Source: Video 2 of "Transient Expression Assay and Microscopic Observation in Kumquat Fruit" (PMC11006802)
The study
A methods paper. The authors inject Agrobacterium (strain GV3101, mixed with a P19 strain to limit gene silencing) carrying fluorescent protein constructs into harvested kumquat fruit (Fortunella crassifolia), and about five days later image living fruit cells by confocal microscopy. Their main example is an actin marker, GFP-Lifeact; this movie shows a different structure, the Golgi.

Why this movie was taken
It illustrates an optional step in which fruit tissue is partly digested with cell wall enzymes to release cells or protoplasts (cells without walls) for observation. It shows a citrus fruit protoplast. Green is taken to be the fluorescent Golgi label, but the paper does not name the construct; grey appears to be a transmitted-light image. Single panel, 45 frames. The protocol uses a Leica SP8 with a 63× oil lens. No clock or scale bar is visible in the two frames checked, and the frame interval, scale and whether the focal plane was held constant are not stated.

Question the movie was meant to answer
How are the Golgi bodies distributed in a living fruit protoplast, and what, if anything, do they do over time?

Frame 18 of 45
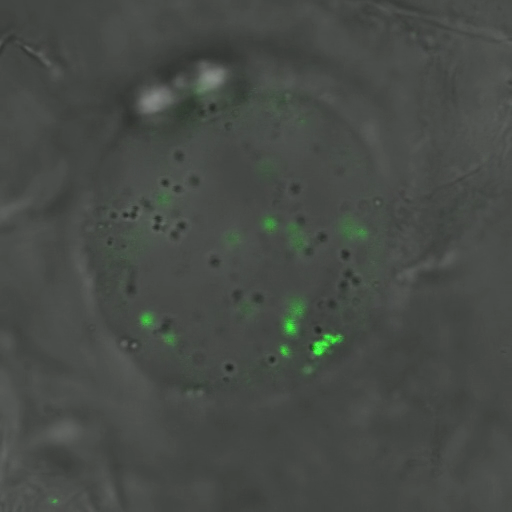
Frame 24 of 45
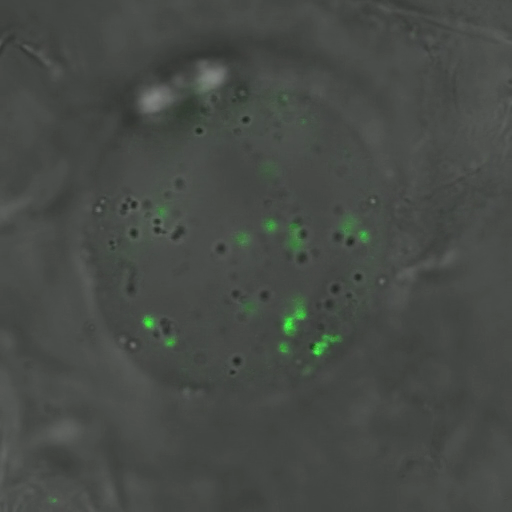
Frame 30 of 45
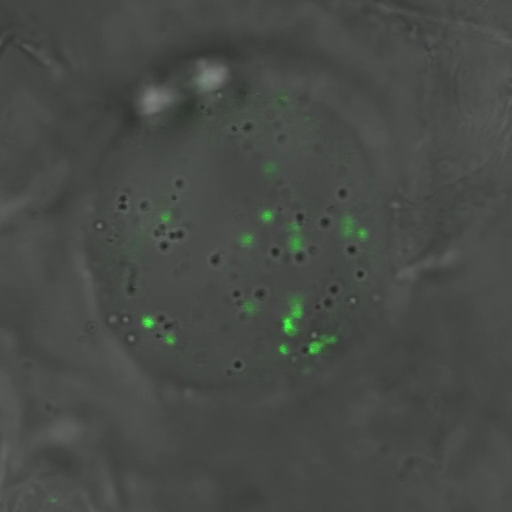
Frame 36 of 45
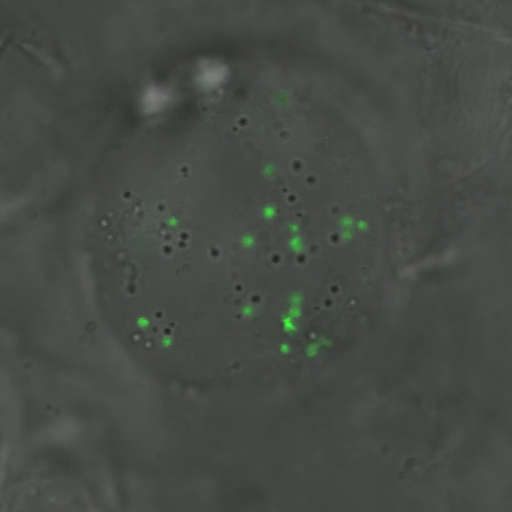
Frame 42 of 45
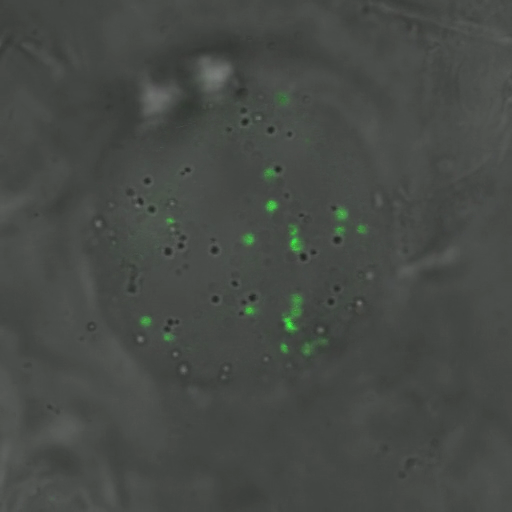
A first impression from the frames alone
Unlabelled granules make long stop-and-go runs past Golgi-labelled bodies that stay in small territories. Seen: granules take steps of about 8-10% of the cell's width (frames 21-24, 30-33, 39-42) and then stop. Labelled bodies beside them shift by about 2% or less per frame. Both kinds of organelle are recorded in the same frames, so the unknown frame interval and any stage shift cannot explain the difference. Known: plant Golgi stacks usually move along actin with myosin XI, and ST-GFP Golgi were reported to move rapidly in kumquat fruit cells (PMC8325690). Inference: these Golgi bodies are selectively tethered, are too aggregated to be carried, or lie at a different depth from the granules.

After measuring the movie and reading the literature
Golgi bodies sit still while some granules run
In one living kumquat fruit cell the bright bodies labelled as Golgi almost all stay where they are while a minority of the small dark granules around them make sudden long moves, although most granules are also still at any moment and one small green object seems to run too.

A fruit protoplast here carries two visible cargoes: bright green bodies, which the authors call Golgi, and many small dark granules seen in transmitted light. The first reader said that granules run and Golgi stay. In this one cell that holds, with limits; the reason for it was not tested and cannot be tested from this file.

From frame 16 on, 74 of 901 granule sightings have no counterpart within 2.6% of the cell width in the next frame, against 1 of 479 for green bodies. Some of the 74 could be granules leaving focus. But 48 are matched by a granule newly appearing nearby, four times the chance rate, and 18 of those lie at least 20 px away, about 7% of the cell width. The remaining 26 are unexplained. One isolated granule pauses and then makes three steps of 9, 9 and 8%. Drift is only 4-5 px in the whole movie.

The contrast holds beside the bodies: 16 of 321 nearby granules moved. It also holds for compact green bodies, 0 of 190 against 10 of 194 granules next to them. Clumping alone is therefore a weaker explanation than I first thought. Position in the image is matched by these tests; depth is not.

Several measurements go the other way. Most granules are parked too: half make no step over 6 px in 8 frames, and while parked they jitter almost as little as the bodies. One body ranged over a tenth of the cell. In frame 13 a green object sheared by the scan appears, and in frame 14 a sharp green spot lies 23 px away. If it is one object, a labelled body ran. It is the only strong case among 6 transients, yet it shows how a thin optical section can hide runners.

A long pause, poor carriage, tethering and unequal depth all remain. Focus moves through the cell during the movie, and the passages read state no construct, scale or interval. The same group saw rapid Golgi movement in kumquat. Leaf studies show that organelles in one cell differ, although Golgi there are movers. The paper says only that the movie shows Golgi movement; its other images show actin, free GFP, workflow and injection. This is a small, sound observation of a known kind, useful mainly as a caution about the caption.

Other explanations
1. Depth and survivor bias, about 0.22. Confocal green sees a thin plane, transmitted light a thicker one; a labelled runner would leave the plane or flash for one frame. For: the frame 13-14 object and dim flickering puncta at the upper pole. Against: only 6 one-frame green transients in 43 frames, and many bodies stay trackable without running. True depth match could not be run.

2. Selective tethering of Golgi to ER or cortex, about 0.15. For: compact single bodies also do not run (0 of 190); an ER-Golgi tether is known. Against: no tether marker; parked granules within 15 px show weak step correlation with the green neighbour (mean 0.23, 9 pairs; 0.00 far away; -0.09 at 15-30 px).

3. Clumped marker or not Golgi at all, about 0.13. For: irregular clumps up to 17 px, unnamed construct, no scale. Against: compact bodies are still too; authors call it Golgi movement.

4. Granules lost by focus change rather than moving: a partial rival. It may account for some of the 26 of 74 unmatched losses, but 65% are matched against 16% by chance.

5. Drift, splicing, linking error: rejected as the whole cause.

6. Brownian motion: does not fit three successive 8-9% steps in a similar direction after a pause. Passive carriage in a stream is not excluded.

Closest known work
Nearest, PMC13012880 (opened by keyword passages): Golgi, mitochondria and peroxisomes tracked in the same tobacco cells. Same: organelle types in one cell differ in motility. Differs: Golgi there average 1.17 µm/s, faster than peroxisomes at 0.77. What is left as new: one fruit protoplast in which labelled bodies almost never run while unidentified granules do.

PMC8325690 (opened by passages): same fruit and group; ST-GFP Golgi move rapidly over 30-40 s. No unlabelled granules compared in the passages read.

PMC13680970 (opened by passages): runs and pauses for mitochondria, peroxisomes and Golgi; types partly independent; peroxisomes ran least.

PMC4591342 (opened by passages): Golgi about 1.1 µm/s vs 3.2 µm/s for the myosin-receptor compartment; a faster class beside slower, still moving, Golgi.

PMC5853478 (opened by passages): a truncated golgin lowers Golgi speed and displacement; makes tethering possible.

PMC10346980 (opened by passages): actin- and myosin-dependent lipid droplet movement in pollen tubes; relevant only if the granules are droplets.

PMC7289721 (abstract only): non-mobile Golgi and trafficking vesicles in the alga Penium; a similar contrast, other organism.

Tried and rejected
First granule detector picked up halo rings and gave ambiguous links; replaced by darkness below local background and a step test without identities, with a chance control. My earlier reading of 8.2% as a lower bound was wrong, since focus loss also counts; the pairing test replaced it: 48 of 74 matched, 16% expected by chance. Size as sole cause was tested and weakened: compact green bodies 0 of 190. Movers vs stayers in focus: core contrast 25 vs 23, no real difference, but this is not a depth match. Co-movement of parked granules with green neighbours: weak, 9 pairs, not claimed. Hidden green runners: 6 transients, 1 strong. The example granule could not be followed into frame 25. No speeds in µm/s: scale and interval unknown.

